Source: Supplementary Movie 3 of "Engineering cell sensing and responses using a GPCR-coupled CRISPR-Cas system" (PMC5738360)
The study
The authors build a system in human HEK293T cells meant to link a cell-surface receptor (GPCR) to gene control by dCas9. The receptor here, hM3D, is an engineered muscarinic receptor that recognises the synthetic drug clozapine-N-oxide (CNO). It carries a protease; dCas9 fused to a gene activator (VPR) is tethered to the adaptor protein ARRB2 through a site that the protease can cut.

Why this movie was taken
It gives additional fields of view for the time-lapse test of the system. The cells carry a genomic GFP reporter gene that dCas9-VPR is targeted to, and were transfected with the system's components one day earlier. Only the GFP channel is shown, in greyscale; brightness reports GFP reporter expression. Top row: fields without CNO; bottom row: fields with 20 µM CNO, each row apparently five fields side by side. Imaging began immediately after CNO was added; one frame every 0.5 h for 48 h (clock at top right), 20x objective. Scale bar 50 µm.

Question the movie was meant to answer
Does GFP reporter signal change over 48 h in cells with and without CNO, and if so, when and in which cells?

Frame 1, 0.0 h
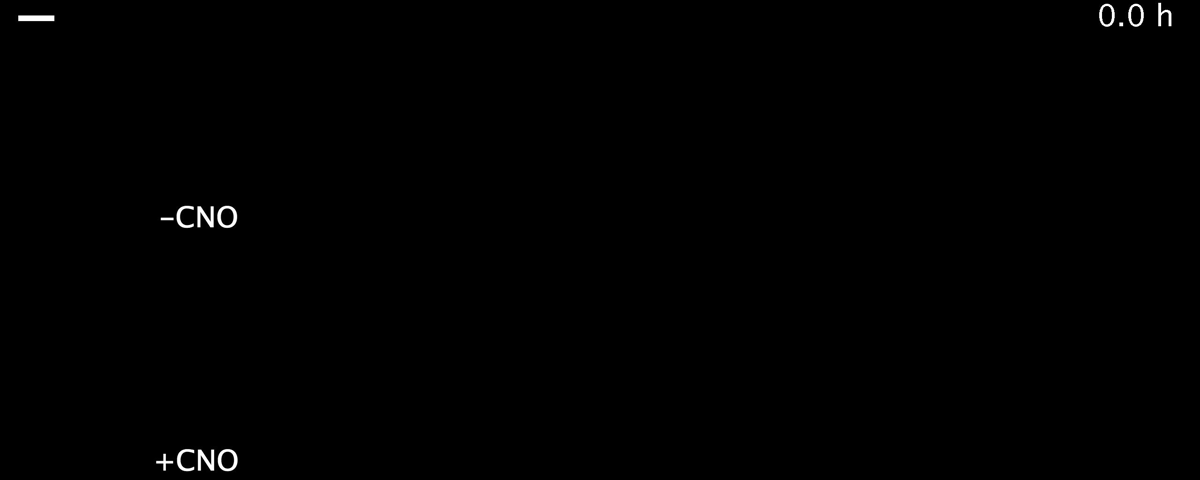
HEK293T cells here carry a synthetic relay from the cell surface to a gene. By design, CNO activates hM3D, whose tail is borrowed from the vasopressin V2 receptor. In other assays the cell's own kinases can phosphorylate this tail, making a docking site for ARRB2 [PMC9855867]. ARRB2 brings dCas9-VPR with it, so the receptor-borne protease can cut the tether. Freed dCas9-VPR can then enter the nucleus, where a guide RNA directs it to the genomic reporter and VPR drives GFP transcription. Because each cut is irreversible, a brief receptor event could become a lasting signal, provided that GFP or freed dCas9-VPR lasts.

The experiment asks whether that relay needs the drug. Chance encounters between protease and tether, especially in cells that took up a lot of plasmid, could release dCas9-VPR without CNO, so the untreated fields measure leak.

At 0 h the reporter is silent in both conditions: no cell shows GFP above the display threshold. This is not yet a stringent test of leak, because the companion mCherry movie of these same fields shows dCas9-VPR itself still faint at this time and similar in the two rows. The treated cells have only just met the drug, and receptor signalling, cutting, nuclear entry, transcription and GFP maturation should together take hours. Without GFP the cells are invisible here, so darkness says nothing about their number or health.

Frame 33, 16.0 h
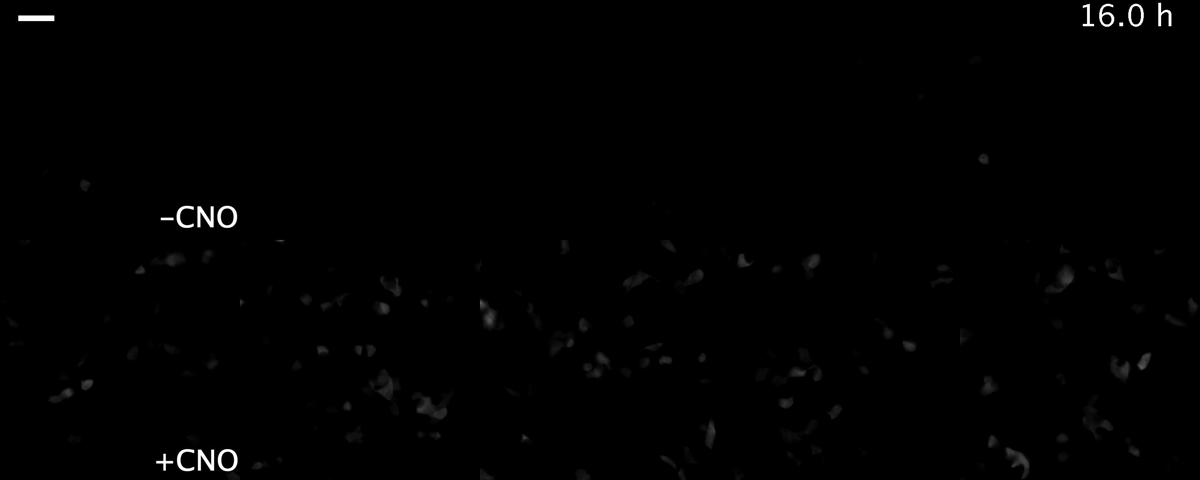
CNO has switched the relay on: by 16 h, more than seventy cells or small groups across all five treated fields are making GFP, against two clear and a few fainter cells without drug. Total GFP is about fifty times higher with CNO, so the system is strongly drug-dependent. The lit untreated cells, the first visible by about 10 h, are probably ones where protease met tether by chance, although autofluorescence of a rounded, dying cell could look similar.

The first treated responder is detectable by about 6 h, at the edge of the third field. It rounds up at 7.5 h, splits in two by 8.5 h, and both bodies spread again, so it divides while its reporter is coming on. Several more cells follow by 9 to 10 h and dozens by 12 to 14 h. Receptor activation and ARRB2 recruitment take minutes in other GPCR systems, so most of the lag probably reflects later steps: dCas9-VPR being freed and finding its target, then GFP being made and matured. Component supply may also limit it, because the companion mCherry movie shows dCas9-VPR rising several-fold in these fields over the same 16 h.

Early responders keep brightening while new cells join them, so the response is graded and asynchronous. Uneven plasmid uptake probably explains this: cells with more of every component should cross threshold first, while cells missing one would stay dark.

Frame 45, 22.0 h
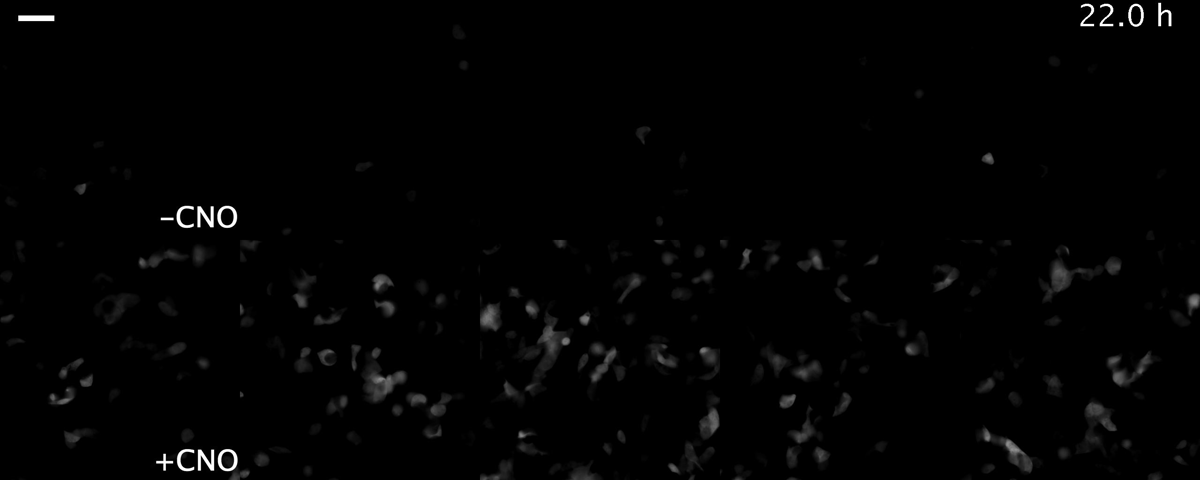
The treated cells are still accumulating GFP: early responders brighten steadily from 16 to 22 h, and many previously dark cells cross threshold in all five fields. GFP synthesis therefore still outpaces its loss by turnover and by dilution at division. This need not mean that receptors are still signalling, because dCas9-VPR already cut free could keep driving the reporter. GFP fills whole cell bodies, and several cells stretch or change shape as they brighten, so responders remain alive and motile.

The leak is now clearer too. More than a dozen untreated cells are faintly lit, most appearing after about 19 h. The two clearest untreated cells from 16 h persist, brighten and become angular, which makes the earlier dying-cell explanation less likely for them. Drug-independent cutting probably feeds this slow signal, though tethered dCas9-VPR reaching the nucleus uncut could do the same. CNO thus still sets how many cells respond and how strongly.

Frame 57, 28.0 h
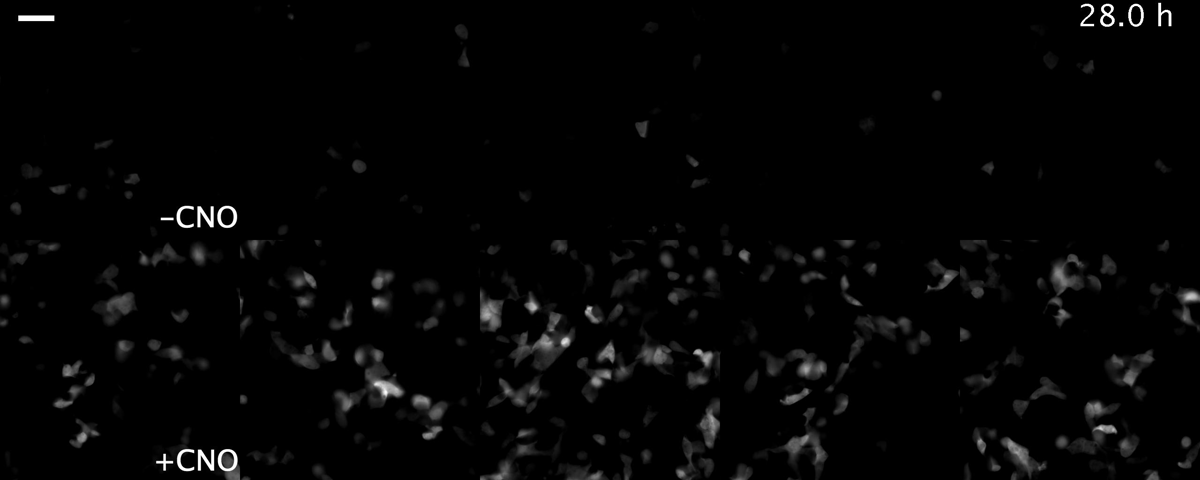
The treated cells are still building up GFP at 28 h with no sign of a plateau: their total has doubled since 22 h. Established responders brighten in all five fields, and faint cells keep joining them, so dCas9-VPR is probably still driving the reporter more than a day after CNO was added. Many responders spread and change shape, lying in contact with other lit cells. The brightest patches, in the second and third treated fields, partly reflect overlapping cells whose GFP adds up. One bright cell in the third field stays compact for the whole six hours, too long for normal mitotic rounding, so it may be poorly attached or dying.

The leak spreads too, nearly tripling in total: roughly thirty untreated cells are now visible, nearly all dim. It is not always cumulative, however. The brightest untreated cell, in the fifth field, loses over 40% of its total signal between 23.5 and 28 h. Its outline barely changes and no sister cell appears, so flattening or division is unlikely; GFP loss outpacing weak synthesis fits better, though leakage from a failing cell or movement out of focus could contribute. At least in this cell, then, GFP is not simply kept once made. Another dim untreated cell, in the third field, shrinks and breaks into brighter bodies from about 27 h, probably an early apoptosis. Without CNO, more cells cross threshold but few become bright.

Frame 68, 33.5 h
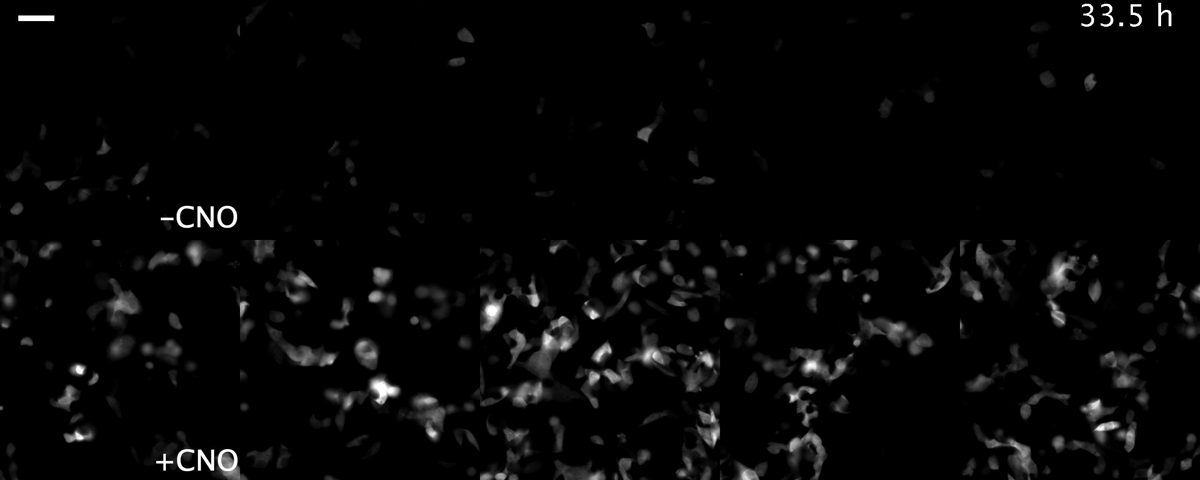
The treated population is gaining GFP at about its fastest rate so far, with the total up by half since 28 h, but now more through established responders brightening than through new recruits. All five fields contribute, and the brightest clusters, mainly in the second and third, intensify while many neighbours stay dim, so the spread between cells widens. Differences in freed dCas9-VPR or guide RNA could maintain this, since unequal synthesis rates grow into larger differences in amount. Some of the peak brightness probably reflects cells rounding or piling up: in the third field, one broad, thin cell stays moderate beside compact, brilliant ones. Lit cells also wrap around dark areas, which may be gaps or unlit non-responders. Not every responder survives: in the third field, a bright, crescent-shaped cell breaks into round bodies at about 30 h, probably by apoptosis.

Leak grows from its low base, up by about three quarters in total. Single untreated cells can accumulate substantial GFP: a persistent cell in the fifth field more than doubles its signal, and one in the third field brightens while making contact with a dimmer neighbour. In the second field, a cell that had stayed round for hours gives way from 30 h to two smaller bodies, probably a slow division. Partitioning of GFP at division would help keep weak, drug-independent expression low.

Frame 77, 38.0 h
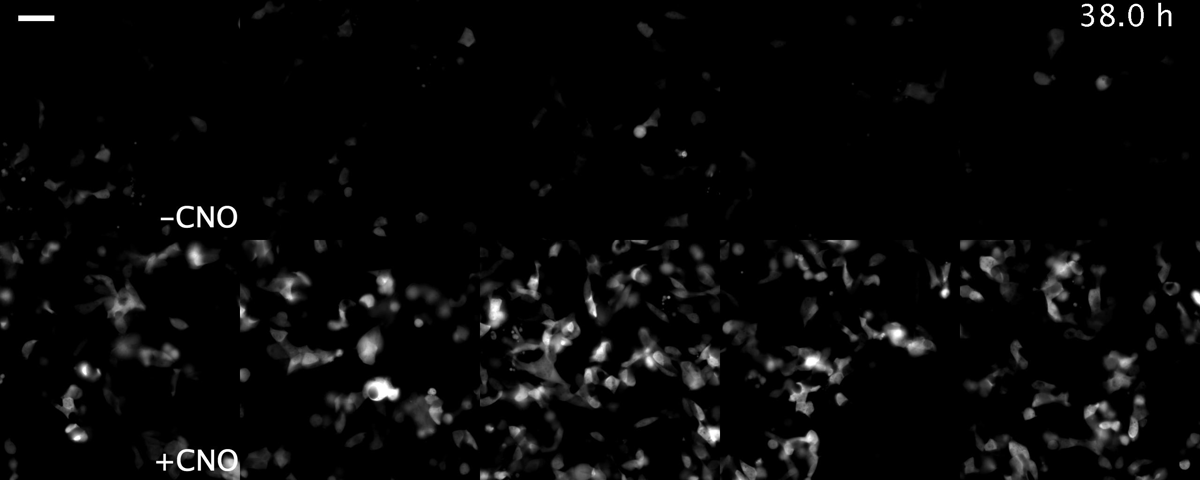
Cell death now removes GFP-positive cells more conspicuously, while the population as a whole goes on accumulating reporter. In the third treated field, a branched, moderately bright cell is intact at 35 h but has broken into a string of small bodies by 35.5 h, and these scatter over the next two hours. This looks like apoptosis: the fragments stay bright, so their membranes probably still hold GFP, whereas a ruptured cell would release it. Untreated cells do the same in the first three fields between about 35 and 36.5 h; two in the third field first contract and brighten sharply. Death without CNO argues against the drug or strong GFP expression as the sole cause. Transfection or culture stress could contribute.

Despite these losses, treated GFP rises by nearly a quarter over 4.5 h, only a little more slowly than before, and all five fields gain. Synthesis therefore still clearly outpaces loss, although some cells dim or reshape. Leak stays far below the treated level but also rises, by about a third. Two of the brighter untreated cells, in the third and fifth fields, round up, perhaps for division or detachment. Rounding inflates their peak brightness, but the fifth-field cell's total signal also grows by about a quarter, so it is still gaining GFP.

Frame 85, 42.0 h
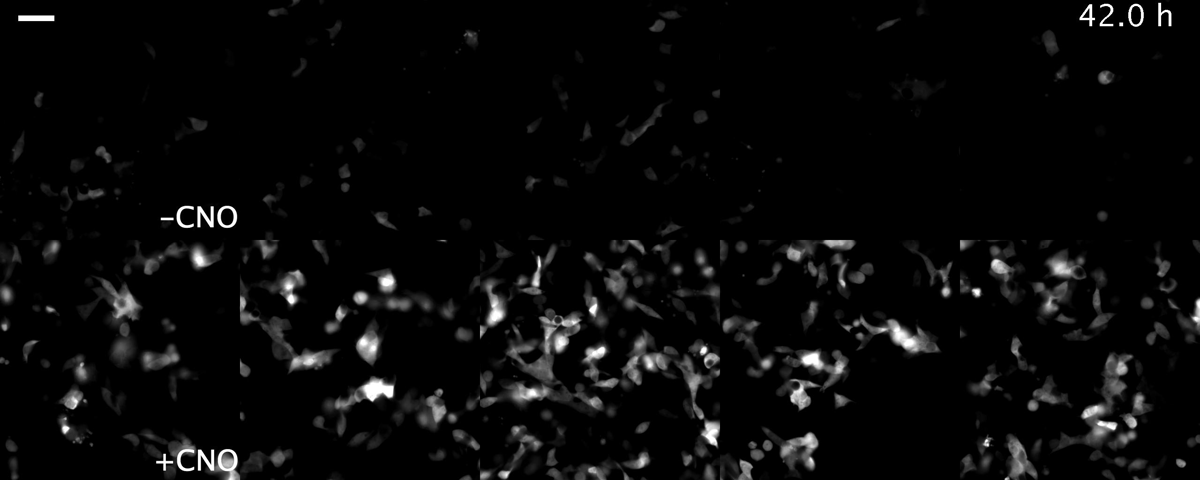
Gain of GFP still exceeds loss in the treated cells, though by a shrinking margin: the total rises by about 15% over four hours, in every field. Clusters in the second and fourth fields and scattered cells in the fifth brighten most clearly, so dCas9-VPR is probably still active there. Meanwhile, a compact, bright responder low in the first field breaks into specks around 40.5 h, probably another apoptosis. In the second field, the brightest responder closes over a round, dark area it had enclosed, which was perhaps a gap or an unlit neighbour that moved away.

The untreated cells show that rounding has different outcomes. In the third field, the rounded cell becomes irregular at 38.5 h, forms two compact bodies by 39.5 h, and these flatten and dim by 41 to 42 h alongside a dimmer neighbour they already touched. This is almost certainly a division, so the earlier brightness was partly geometric. In the second field, an angular cell rounds up at 38.5 h, then becomes ragged and speckled, suggesting death; a cell in the fifth field also turns ragged by 40 h. The fifth field's bright round cell stays round for four hours, unusually long for normal mitosis. Leak remains weak but still creeps up by about a fifth, even as some of its carriers are lost.

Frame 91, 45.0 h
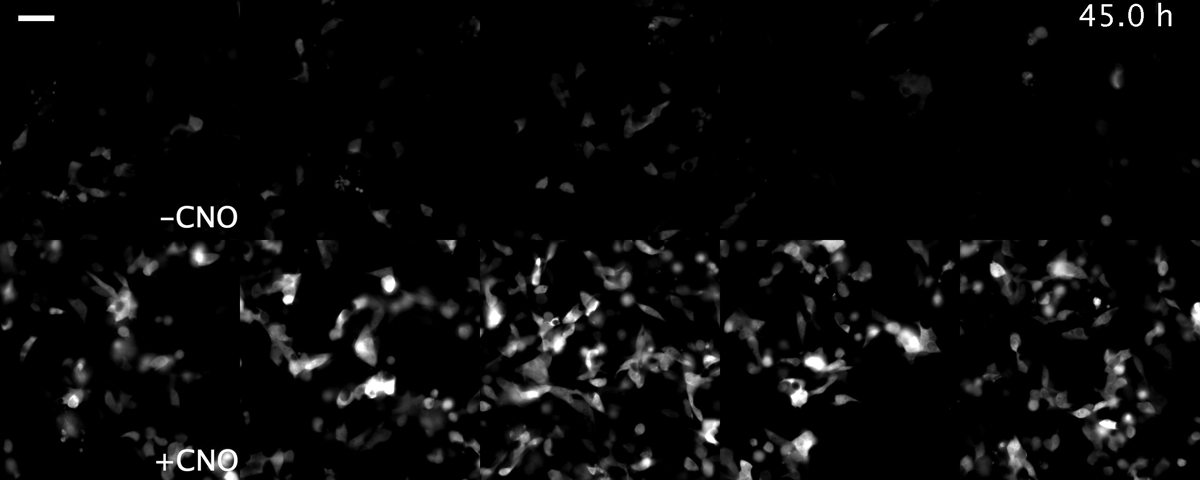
Birth and death of cells visibly redistribute the reporter, while synthesis keeps a slight lead: treated GFP rises by a further 8% in three hours, more slowly than before but not flat. In the second treated field, a bright, rounded responder at 42 h becomes two bodies by 42.5 h, which then stretch out among their neighbours. This is probably mitosis, so responders can still divide, passing GFP, and presumably freed dCas9-VPR, to both daughters. Lower in the same field, an angular cell rounds up by 43 h and is still round at 45 h, which could be a prolonged mitosis or detachment. The brightest clusters gain further and partly saturate the display, so their true gain is probably larger than it looks.

Without CNO, weakly lit cells are being lost. In the second field, a compact cell contracts and breaks into a cluster of small bodies by 44 h, a cell in the first field does so at about the same time, and in the third field a round cell fragments by 45 h. Apoptosis is therefore clearly not CNO-specific. Yet total leak still grows by nearly a fifth, because surviving cells brighten and new ones appear. The fifth field's long-rounded cell narrows and elongates from about 43.5 h, which makes imminent death less likely for it.

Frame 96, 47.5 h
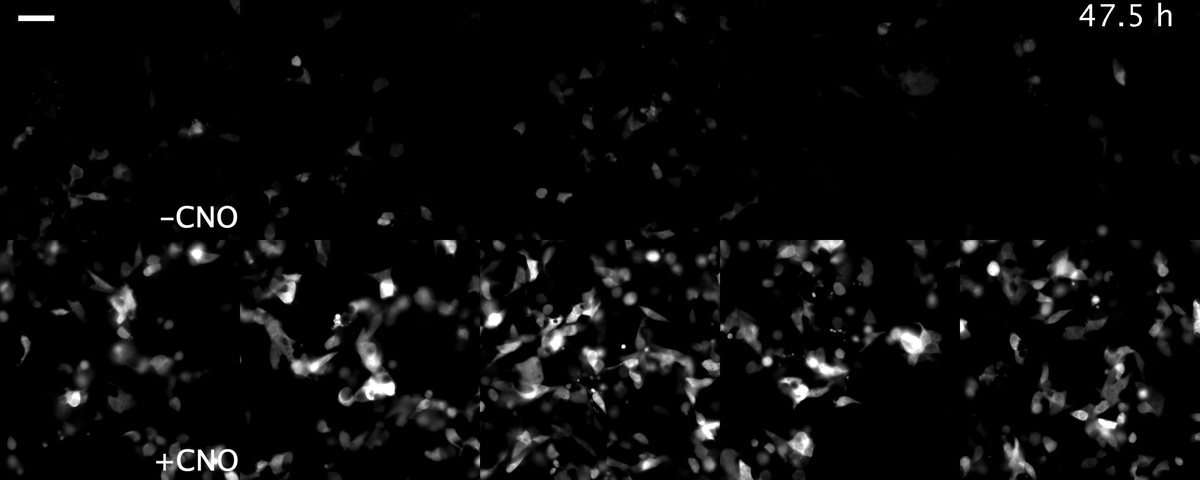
Cell death is now the main visible change, while treated GFP still climbs slowly, by about 4 to 5% since 45 h. In the second treated field, a bright, curved responder narrows, then breaks into specks by 47 h. In the third, a thin, stretched responder and a compact cell beside it fragment between 46 and 46.5 h, and new specks appear in the fourth. All fit apoptosis. The third field's total has stopped rising, while the second, fourth and fifth still gain. Division probably continues alongside: low in the second field, the cell that rounded up at about 43 h gives way by 45.5 h to a pair of dimmer bodies, which then spread, so its long rounding was more likely slow mitosis than detachment.

Without CNO, one end of the third field's long, relatively bright chain of cells turns speckled at 46.5 h and is breaking up by 47.5 h. The other end, where the earlier rounded cell divided, stays intact, so leak loses only part of this group. In the second field, an angular cell contracts into a compact, two-lobed body, either dividing or beginning to die, and a dim spread cell nearby becomes small and lumpy.

Nearly two days on, CNO still separates the rows about fifteenfold in total GFP, despite leak and death in both conditions. The ratio was larger earlier, because leak has grown proportionally faster.

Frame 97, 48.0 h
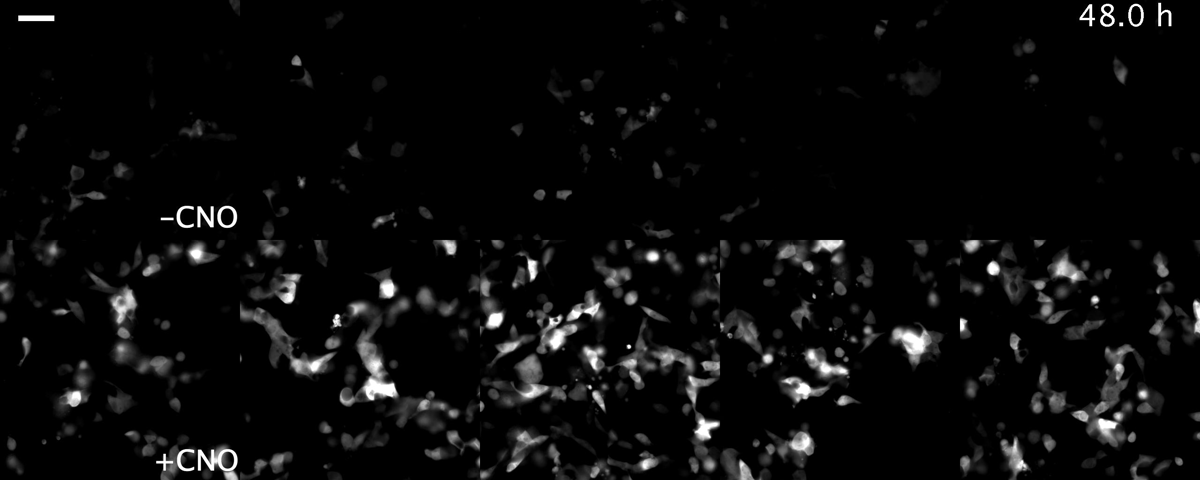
Treated GFP barely changes over this last half hour, and what changes is mostly cell shape. That interval is too short to show a plateau: the rise has slowed to less than half its fastest rate, but display saturation in the brightest clusters may hide further gain. In the second treated field, the fragments of the curved responder stay in a small cluster, and a bright, curved cell lower down becomes rounder and dimmer, more likely a change in thickness or focus than GFP loss at this speed.

Without CNO, death continues. The second field's two-lobed body draws out into a lumpy, beaded shape with a separate bright speck, which favours death over division, and the small, lumpy cell near it contracts further. In the first field, a bright, compact cell already shedding specks breaks up and dims, and another that had rounded an hour earlier is now a short string of bodies, so both are probably apoptotic. Fragments of the third field's dying cell persist.

Across 48 h, then, CNO produces a delayed, uneven and lasting reporter response above a slow, weak leak that is still growing. The persistence fits irreversible cutting with either stable GFP or continuing synthesis, but the movie cannot separate these, nor show whether dark cells lacked components or simply failed to respond.

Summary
By design, CNO activates hM3D, which recruits ARRB2 carrying tethered dCas9-VPR. The receptor's protease cuts the tether, and freed dCas9-VPR enters the nucleus and switches on the GFP reporter. The movie shows only that last output. At 0 h all fields are dark. The first treated cell is detectable by about 6 h and divides by 8.5 h; several are lit by 9 to 10 h, a lag that probably reflects dCas9-VPR build-up and release plus GFP synthesis. By 16 h more than seventy treated cells or groups are lit, and recruitment and brightening continue through 28 h. GFP rises fastest at about 28–33.5 h, when established responders brighten more than new ones join. The rise then slows but does not clearly stop: the total gains about 30% between 38 and 48 h, and saturated clusters hide further gain. Untreated cells leak weakly, mostly after about 19 h, and keep gaining to the end. Lit cells fragment in both conditions, from about 27 h and more often after 35 h, while others divide. Irreversible cutting with stable GFP or continued synthesis would explain the lasting signal.

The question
GFP rises in both conditions, but far more with CNO: about fifty times the untreated total at 16 h and fifteen times at 48 h, because leak grows proportionally faster later. Treated cells respond asynchronously in all five fields and to very different levels. Untreated cells include a few faint ones by 16 h and roughly thirty by 28 h, most staying dim. The movie therefore answers whether and when the signal changes clearly, but which cells respond only partly. Dark cells are invisible, so the responding fraction is unknown, and nothing here marks plasmid uptake, receptor activity or tether cutting. Brightness also changes with rounding and overlap. The companion mCherry movie of the same fields adds a caveat: dCas9-VPR starts similar in both rows but becomes roughly one and a half to two times brighter with CNO. That seems too small to explain the GFP difference alone, but it may contribute.

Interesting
Lit cells break into bright, scattering fragments with and without CNO. This is probably apoptosis (fairly confident), perhaps from transfection, culture or imaging stress. A caspase dye, with untransfected and unimaged controls, would test this and whether CNO changes the rate.

Leak appears late and seldom makes cells bright. Slow chance cutting could be limited by dilution and cell loss, or uncut dCas9-VPR could reach the nucleus (low confidence). Some receptors contact arrestin before ligand is added [PMC5708895], another possible source. One untreated cell loses most of its GFP between 23.5 and 34 h without visible division or spreading, so the reporter may turn over in hours, or that cell may be failing (low confidence). A protease-dead receptor, an uncleavable tether and a non-targeting guide would separate the leak sources, and blocking translation would measure GFP lifetime.

Bright responders often lie in clusters beside dim cells, and responders divide, for example at about 8.5 and 42.5 h. Clusters could be sister cells sharing inherited plasmid and dCas9-VPR, or simply overlapping cells (moderate to low confidence). Lineage tracking with a nuclear marker, tagged components and confocal imaging would tell. CNO washout would test whether daughters keep making GFP.

